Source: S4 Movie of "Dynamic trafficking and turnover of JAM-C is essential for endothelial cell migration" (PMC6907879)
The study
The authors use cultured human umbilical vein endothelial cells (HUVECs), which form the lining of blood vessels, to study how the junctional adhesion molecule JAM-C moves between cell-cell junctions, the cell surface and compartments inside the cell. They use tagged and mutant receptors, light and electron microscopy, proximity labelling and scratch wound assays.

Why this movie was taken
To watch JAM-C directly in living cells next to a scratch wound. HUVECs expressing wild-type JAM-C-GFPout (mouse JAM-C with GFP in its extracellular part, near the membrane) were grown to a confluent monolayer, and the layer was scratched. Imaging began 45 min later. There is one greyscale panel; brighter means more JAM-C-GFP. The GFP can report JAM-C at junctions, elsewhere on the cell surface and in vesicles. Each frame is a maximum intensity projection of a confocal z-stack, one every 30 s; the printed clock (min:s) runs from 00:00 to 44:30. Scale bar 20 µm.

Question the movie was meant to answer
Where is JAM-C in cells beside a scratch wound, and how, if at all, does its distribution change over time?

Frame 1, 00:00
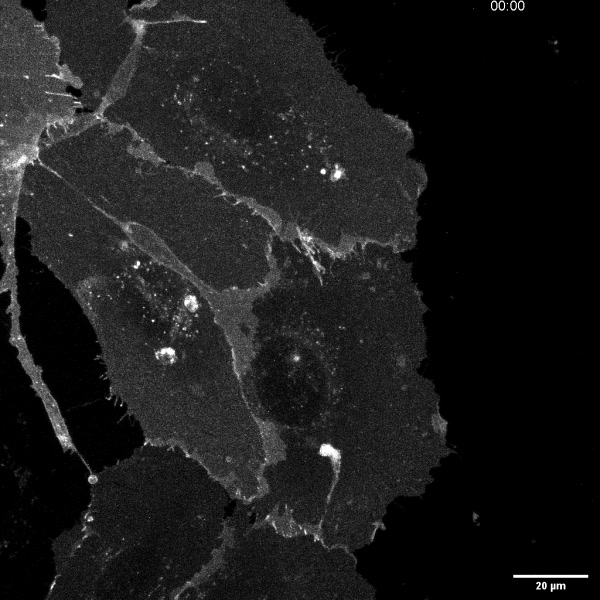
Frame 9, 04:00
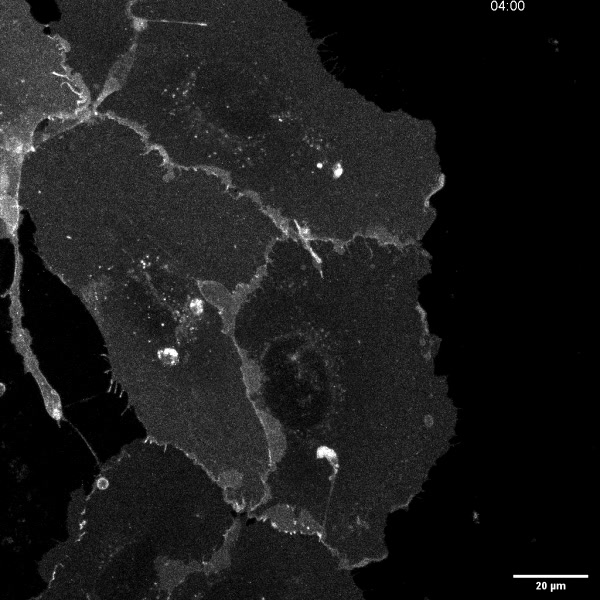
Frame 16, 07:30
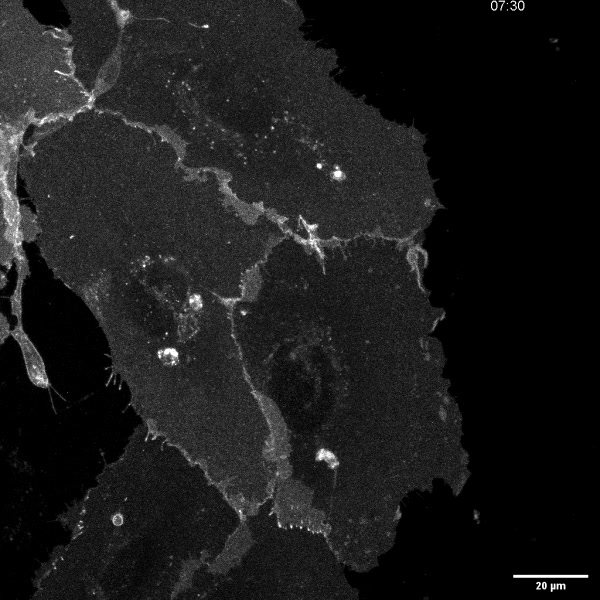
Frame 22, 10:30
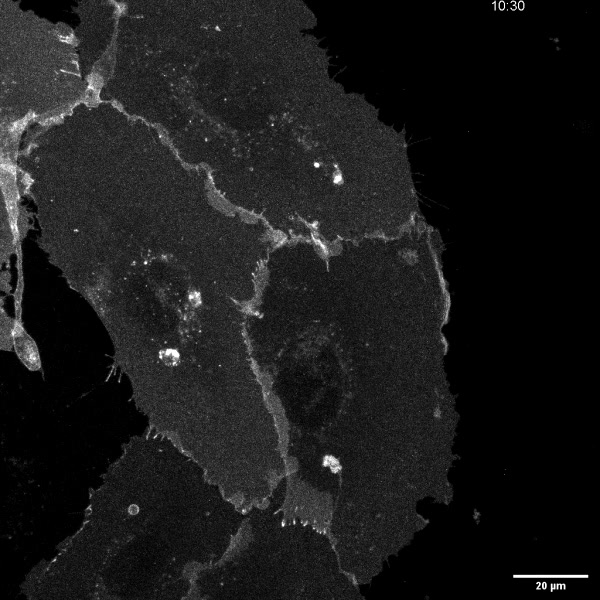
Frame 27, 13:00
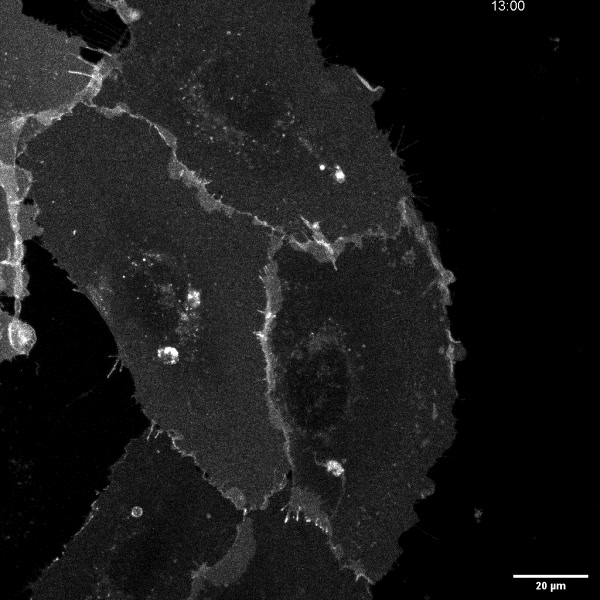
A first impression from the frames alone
The large JAM-C bodies may be end products of junctional streaks that are drawn in and compacted. Seen: at 00:00 the lower cell's large carrier is a hooked body with a thread running to that cell's lower border. Over about 10 minutes it becomes more compact and the thread fades. At 44:30 the upper cell's streak has nearly the same form: a compact bright body with threads to the border. Inference: the two may be early and late stages of one process, in which stuck junctional membrane is pulled inward and rounds up. This would give the unexplained large carriers a junctional origin and could explain why they stay bright (still open to neutral medium). The stages come from two different cells, so the order is a hypothesis.

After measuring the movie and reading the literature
A junction streak shortens; compaction not shown
Beside a scratch wound, one long JAM-C-bright streak that crossed a cell-cell border ended up over one cell and shortened to half its length on a thread, much as a bright body in a neighbouring cell had looked, but both lost signal as they shortened rather than packing it together, and no streak was followed all the way to a round body.

What speaks against the finding comes first. It says stuck junctional membrane is pulled in and compacted into a large bright body. Compaction was tested and not supported: streak and carrier both halve in length at nearly constant width, and signal falls in the same proportion. They look rounder because they are shorter. The streak is still a spear at the last frame, so 0 of 1 streaks became a round body. The carrier is not clearly pulled inward; the border retreats to it. No other movie repeats the sequence (0 of 3), though these are weak tests.

What is seen is still informative. At the start several bright rods straddle the junction between the upper and lower wound-edge cells; they become one spear that by about 35 min lies over the upper cell with a thread to the border. The thread is above controls at frames 74-84 but not at 89. Its lower tip retracts relative to a body in the same cell, from 24 to 16 um. The lower cell's carrier begins with a thread to its own border that loses about three quarters of its contrast in ten minutes. The resemblance is real, but the carrier's earlier history is outside the movie.

Six bright bodies were followed. Four were present from the first frame. Of the two whose appearance is seen, one small body separates from a junctional knob and one larger body grows beside the nucleus without a streak. So a junction can give rise to a small body (1 of 2), and no large body was seen to come from one. One large body never dims and two others fade without a streak, so fading and shrinking are not special to threaded objects.

The simplest account of the streak is a known one. Asymmetric endothelial junctions are engulfed by the follower cell, shorten and are internalised. Depth, membrane ownership, the pulling force and openness to the medium cannot be tested in a one-colour projection, so debris or retraction-fibre material remains possible.

The paper says large vesicles form at junctions that are coming apart, and Fig 9A prints this field while marking other, smaller structures. Figs 2, 5 and 8 do not show the sequence. What is left as new is one long JAM-C streak shortening on a thread, and a plausible but unproven link to one carrier.

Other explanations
1) Endosomal origin of the large carrier, thread a tubule or a stretched neck. For: the one large body seen to arise does so near the nucleus without a streak; the source paper sees tubules leaving large structures. Against: the thread runs straight to the border and fades over about 15 min. About 45% for the carrier. 2) Retraction-fibre remnant or debris on or under the cells, dragged as borders move. For: long-lived, max projection gives no depth, no rounding. Against: starts as junction-aligned rods and keeps a thread. About 20% for the streak. 3) Tilt or focus change in a max projection. For: length and signal fall together at constant width, as tilt or leaving the stack could give; the carrier's signal partly recovers late. Against: the streak's lower tip retracts while a thread appears behind it. About 10% as the main cause. 4) Bleaching: rejected as the main cause, the left big body does not dim, though two other bodies do fade. 5) 'Stays bright because open to neutral medium': untested. The carrier in fact dims by half, and a body without a visible thread stays bright, which does not favour it.

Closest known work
Nearest opened: PMC13404086 (passages): endothelial asymmetric junctions are double-membrane tubes engulfed by follower cells; they lengthen, shorten through compaction (BIN1) and are internalised (SNX9, dynamin-2). Same: a finger across a contact shortens and passes to one side. Different: VE-cadherin; here JAM-C, a 10-20 um object on a thread, signal lost with length. Left as new: one event, in one movie, of a long JAM-C streak shortening on a thread; the link to large bodies is not established. PMC8110786 (passages): tubular PACSIN2/EHD4/MICAL-L1 compartment at trailing ends. PMC4947187 (passages): PACSIN2 limits VE-cadherin internalisation there. PMC5557494 (passages): claudins taken into the neighbour in large double-membrane vesicles, epithelial cells. Hayer et al. 2016 on engulfed cadherin fingers: not read (the id tried was not open), known through citations. PMC6907879: source, passages read.

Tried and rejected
Compaction: I first reported it from length, aspect ratio and mean brightness; width and signal per length do not support it, and I withdraw it. Universal streak origin: rejected by the perinuclear body. Carrier drawn inward: not supported, the border reaches it. Bleaching as sole cause, repeated frames: rejected. Failed measurements: trackers lost the carrier or streak; wrong seeds for control bodies; the finger-body track jumped to the junction, repeated; the streak-thread probe gave no usable signal at f49-69 at the lower threshold, where the tip lies at or near the border, and failed at f89; at the lowest threshold the left upper body merged with neighbours.

